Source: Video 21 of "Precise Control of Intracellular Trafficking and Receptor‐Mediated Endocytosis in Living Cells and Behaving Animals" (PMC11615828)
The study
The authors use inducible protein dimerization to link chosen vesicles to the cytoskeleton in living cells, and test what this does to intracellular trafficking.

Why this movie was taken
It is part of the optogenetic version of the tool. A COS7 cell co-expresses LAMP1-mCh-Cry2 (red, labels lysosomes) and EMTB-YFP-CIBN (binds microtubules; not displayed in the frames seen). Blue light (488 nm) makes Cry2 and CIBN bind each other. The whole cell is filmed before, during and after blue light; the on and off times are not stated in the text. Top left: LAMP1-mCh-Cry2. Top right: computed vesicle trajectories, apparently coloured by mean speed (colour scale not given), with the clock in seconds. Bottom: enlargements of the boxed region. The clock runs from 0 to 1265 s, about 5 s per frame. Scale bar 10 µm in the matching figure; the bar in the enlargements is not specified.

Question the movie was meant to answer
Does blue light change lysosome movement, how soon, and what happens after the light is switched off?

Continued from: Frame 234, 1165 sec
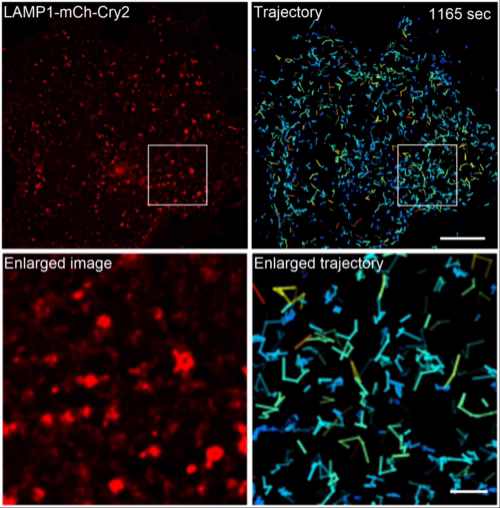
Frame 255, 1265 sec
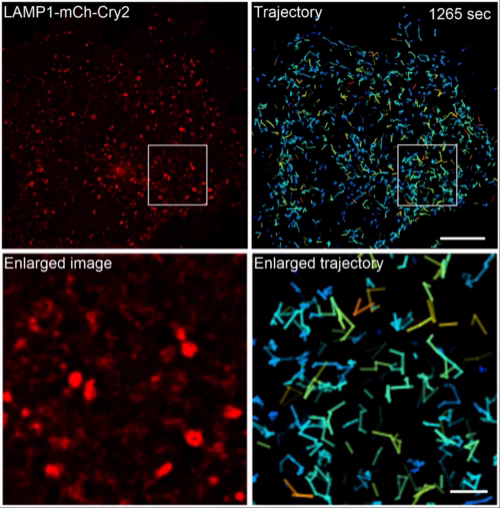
The lysosomes are still mobile in the dark at the end of the movie, 895-900 s after the blue-light marker disappeared. Tracks across the cell remain open and multi-step, with several faster ones in the enlarged region, and median 5 s steps are still about 0.04 µm/s, so the sparser tracks at 1165 s did not herald renewed tethering. Overall, step speed was roughly halved in the first lit frames and recovered over one to two minutes of dark to about four fifths of its starting value, as expected for reversible Cry2-CIBN links rather than lasting light damage. The missing fifth could be residual tethers, mild light stress or dimmer LAMP1.

In the enlarged region, the LAMP1-rimmed body loses its projections and is round by 1175 s, shows short side arms again at 1180-1185 s, becomes irregular at 1195 s, and cannot be followed with certainty by 1215 s. Such rapid change suits tubules that extend and retract or docked neighbours that come and go, so fusion remains unproven. An elongated cluster separates between 1215 and 1245 s into a round lysosome and a neighbour, favouring undocking, though fission is possible. A large lysosome wanders to and fro within about 1-2 µm in 100 s, with single steps up to about 1 µm, as ordinary pauses and reversals would produce.

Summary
This COS7 cell carries lysosomes in both directions along microtubules; from other work, kinesins and dynein drive the runs, both through the small GTPase ARL8 [PMC8938451]. Blue light should join Cry2 on LAMP1 to CIBN on microtubules, adding static links that motors must pull against. From 0 to 180 s, lysosomes mixed runs, pauses and reversals, with a median 5 s step of about 0.05 µm/s. In the first lit frames (185-200 s) that had already fallen to about 0.026-0.03 µm/s, and it settled at 0.021-0.024 until the light went off, although some lysosomes still crept or escaped. After light-off (365-370 s), steps rose to about 0.028, reached about 0.04 by 500 s, and stayed there until 1265 s, probably as Cry2-CIBN links dissolved and ordinary motor control returned. The population stayed dispersed throughout, as expected if lysosomes were held in place rather than hauled to one side. LAMP1 dimmed by about 40%, probably by bleaching.

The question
Yes: blue light roughly halves lysosome step speed and cuts fast steps (above 0.15 µm/s) from about 10% to 1-3%; part of what remains is jiggle. The slowing is nearly complete in the first lit frames, but its onset cannot be timed to the second: at both light switches the lysosomes jump between frames, at light-on as far as in about 25 s of normal travel, so filming was probably paused. The displayed tracks lag, which makes the brake look gradual until about 245 s. In the dark, movement returns with a time constant of roughly 80 s and levels off by about 500 s at some four fifths of the starting speed, so recovery is large but perhaps not complete; dimming and leftover tethers could both contribute. In the study's locally lit cell, lysosomes slow inside the lit spot and not outside, which argues against whole-cell stress or an imaging effect. Neither movie has a CIBN-free light control, so tethering as the cause is strongly suggested but not proven. Lit Cry2 also binds itself [PMC5601944] and could stick lysosomes to one another, but no clumping appears.

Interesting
1. Some lysosomes kept moving in the light, including one creeping roughly 3 µm by 320 s. They may carry few tethers, or their motors may drag or break links. Moderately sure of the movement, unsure of the cause. Test: compare each lysosome's speed with its Cry2 signal and local EMTB density, and vary the light dose.

2. Anchored lysosomes still stretched, opened and compacted between 245 and 320 s, so membrane remodelling may need less motor freedom than travel does. Fairly sure of the shape changes; tubulation is a guess, since overlap or focus could mimic it. Test: fast super-resolution imaging with a luminal dye, with and without light.

3. Lysosomes often paired for up to about a minute and then separated, as at 675-745 and 795-860 s. This suggests reversible docking; from other work, late endocytic organelles can tether and exchange content by kiss-and-run [PMC8186482]. Moderately sure of contact; exchange is unseen. Test: load two populations with different luminal dyes, and deplete HOPS tethering proteins.

4. One large lysosome probably ran about 3.5 µm inward at 955-960 s (0.7 µm/s) and about 3 µm back outward at 990-995 s (0.6 µm/s). Long after light-off, motors can evidently switch direction and run almost unhindered. Moderately sure of its identity. Test: image at sub-second intervals with labelled microtubules.

